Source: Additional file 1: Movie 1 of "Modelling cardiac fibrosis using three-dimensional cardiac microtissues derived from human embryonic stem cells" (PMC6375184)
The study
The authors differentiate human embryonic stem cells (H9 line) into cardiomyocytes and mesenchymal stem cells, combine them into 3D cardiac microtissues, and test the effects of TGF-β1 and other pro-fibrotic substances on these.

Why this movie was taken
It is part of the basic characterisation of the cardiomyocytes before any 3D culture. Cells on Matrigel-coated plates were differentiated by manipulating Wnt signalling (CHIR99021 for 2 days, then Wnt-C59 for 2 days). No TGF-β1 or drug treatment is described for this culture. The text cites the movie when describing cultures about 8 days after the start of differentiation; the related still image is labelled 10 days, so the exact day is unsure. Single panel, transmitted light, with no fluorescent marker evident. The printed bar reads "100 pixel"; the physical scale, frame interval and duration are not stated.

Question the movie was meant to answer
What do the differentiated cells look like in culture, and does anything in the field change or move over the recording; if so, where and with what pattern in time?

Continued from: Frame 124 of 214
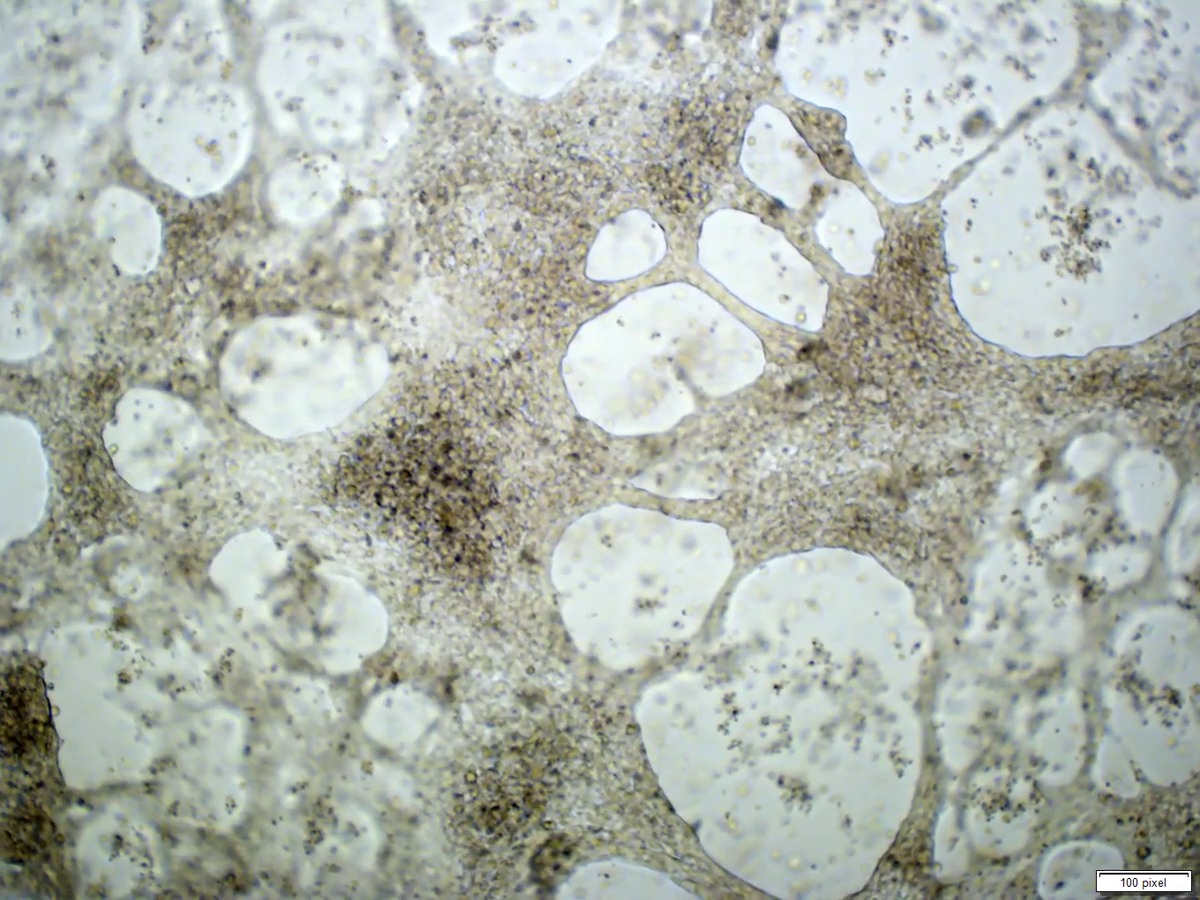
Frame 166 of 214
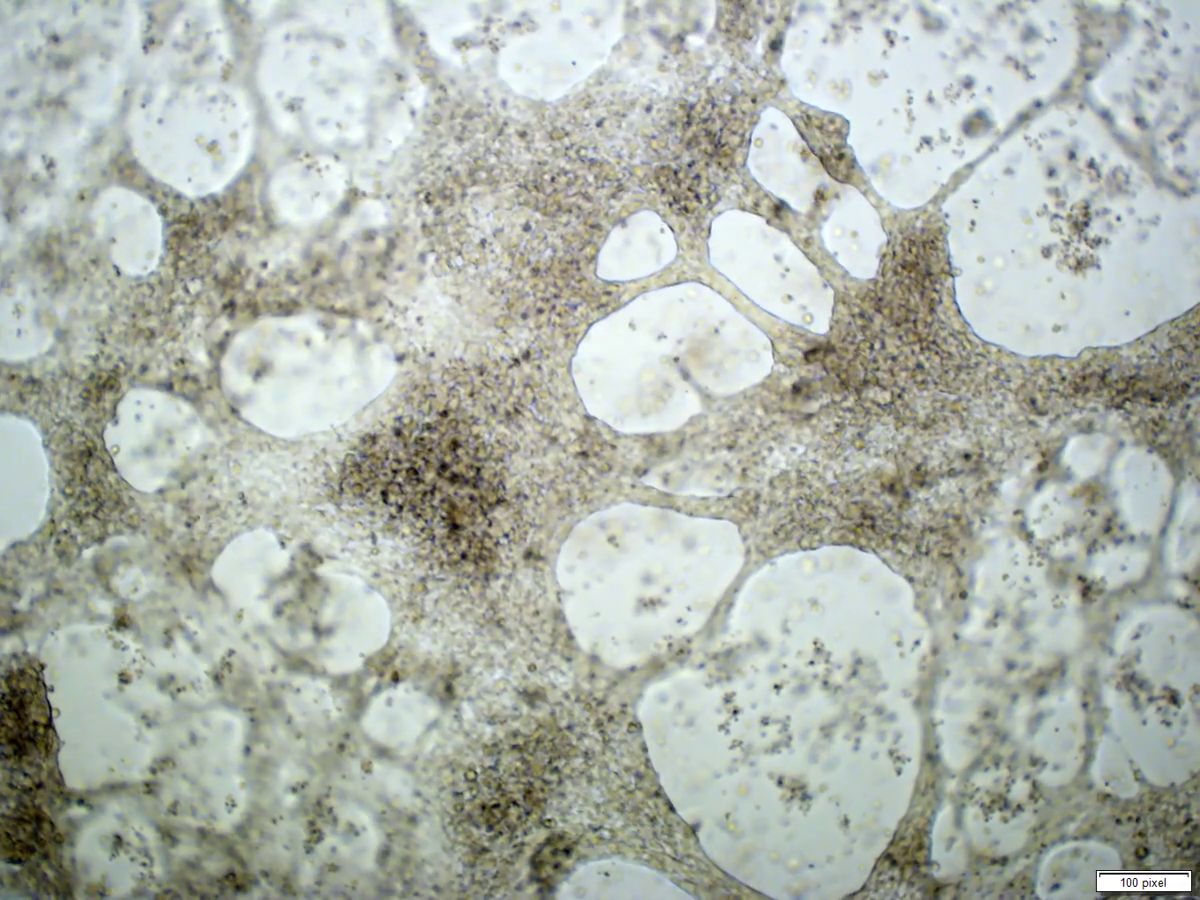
The tissue has returned to full, regularly spaced beats without visible remodelling: the same straps, rims and openings persist, and frame 166 looks shifted from 124 mainly because the sheet is nearer its relaxed state. Cells around the mound draw the central opening's near rim toward them to peaks near frames 130 and 151, with a fuller stroke in the second, and let it recoil to rest near 141 and 163. Intervals of about 23 and 21 frames follow the early beat. By 166 the left flank is already pulling again and the mound is starting to follow.

The right side again runs ahead. At the beat near 130 the two sides are within a few frames of each other, but in the next the far rim is farthest out near 146, is already turning inward while the mound is still pulling, and swings in fastest around 150–153. Far-side cells probably shorten and relax sooner, so the still-contracted mound drags their rim inward; a purely passive pull through the straps cannot by itself explain the outward movement that comes first.

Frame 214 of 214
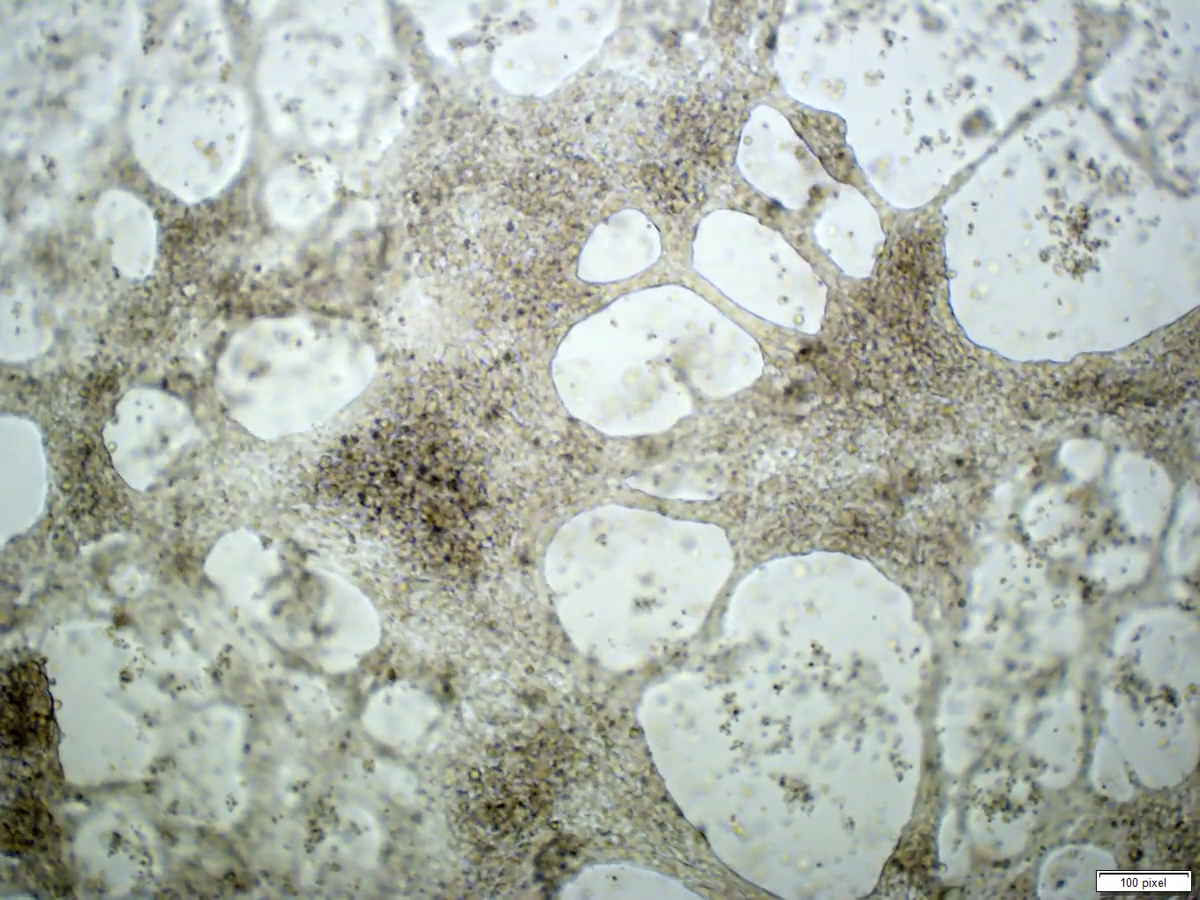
The tissue keeps beating to the end and stops close to the peak of a contraction. Cells around the mound hold the near rim of the central opening pulled in near frames 173 and 194, letting it recoil to rest near 184 and 206 after each. They then start a new pull that has reached almost its usual extent by 214, drawing the mound toward its left flank and narrowing the opening there. Mound peaks near 172 and 193 again lie about 21 frames apart.

The far rim swings inward before the mound has recoiled in both beats, and in the last pull it turns toward the mound from about 212, as expected if the right side again releases first, now by about five frames. The outer right arm has also weakened, moving only about a third as far as in its strongest beats, while the mound's stroke is as large as ever. Local fatigue, altered coupling or a changed balance of pulls could explain this.

Unchanged straps and openings point to reversible, recurrent cardiomyocyte contraction, most likely spontaneous. Without calcium or voltage signals, gap-junction spread remains unseparated from mechanical pull.

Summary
Differentiated human stem cells form a connected, multilayered sheet that beats repeatedly from more than one region. Cells around and to the left of the central mound shorten, pulling the near rim of the central opening toward them; the broad arm of tissue beyond the opening pulls the opposite way, toward the right margin, so the opening is stretched and released once per beat. Recurrent, most likely spontaneous, depolarisation and calcium-triggered actin–myosin sliding is the expected mechanism in young cardiomyocytes, although neither signal was recorded. Beating clusters by about day 8–9 are reported for a similar CHIR99021 and Wnt-inhibitor protocol [PMC7140528].

The mound reaches ten peaks, near frames 9, 31, 51, 71, 91, 106, 130, 150, 172 and 193, with another nearly complete at 214. The average interval is about 20 frames; all lie between 20 and 23 except 91–106, which lasts only about 15. Between those two beats the mound gives back just a third of its stroke, while the lower right corner and the lower-left mass keep cycling fully. Straps and rims survive every beat, so the deformation is largely reversible rather than migration or tearing.

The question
The movie clearly answers whether the culture moves: the cells form a crowded sheet with cords and rounded openings, and it contracts rhythmically. The mound shifts by about a quarter of the printed bar in each full beat, and the outer right arm by up to about 40% of it in the earlier beats. The dense lower-left mass moves about a third as far as the mound, while debris in the large openings barely moves. Frames 1–22 show a full stroke and return, and the rhythm persists to the end. Frame 11 is just past peak contraction, 65 near the relaxed state, and 214 close to a peak.

It only partly answers the timing, because the frame interval is unknown, so no rate in beats per minute can be given. It cannot show which individual cells are cardiomyocytes, their purity, or how excitation spreads.

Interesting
First, the two sides of the central opening drift in and out of step. They peak together near frame 9, the right side then leads the mound by more in successive beats, the lead vanishes at the early beat near 107, and it grows again to about five frames by 193. Two loosely coupled pacemaking regions, or a lengthening conduction delay that resets, would both produce this. Confidence is good for the drift and low for its cause: in other human cardiomyocyte sheets, contraction began at several sites although excitation spread in one direction [PMC7511828], so the first tissue to move need not be the first excited. Calcium or voltage imaging, gap-junction block and cutting a strap would separate these.

Second, the incomplete relaxation between frames 91 and 106 is a real change in the beat, because other regions move normally throughout it. Slow calcium removal, or groups of cells contracting out of step and holding tension, are possible causes. Confidence is high that it happened, low for why. Local calcium imaging would show whether calcium stays raised there.

Third, the outer right arm weakens in the last three beats to about a third of its strongest movement, while the mound's stroke does not fall. Local fatigue, a failing connection or a shifting balance of opposed pulls are guesses; a longer recording and traction-force measurement would help. The lower-left mass also moves in rhythm, but whether its cells contract or are dragged is open; cardiac troponin T staining and local calcium imaging would tell.

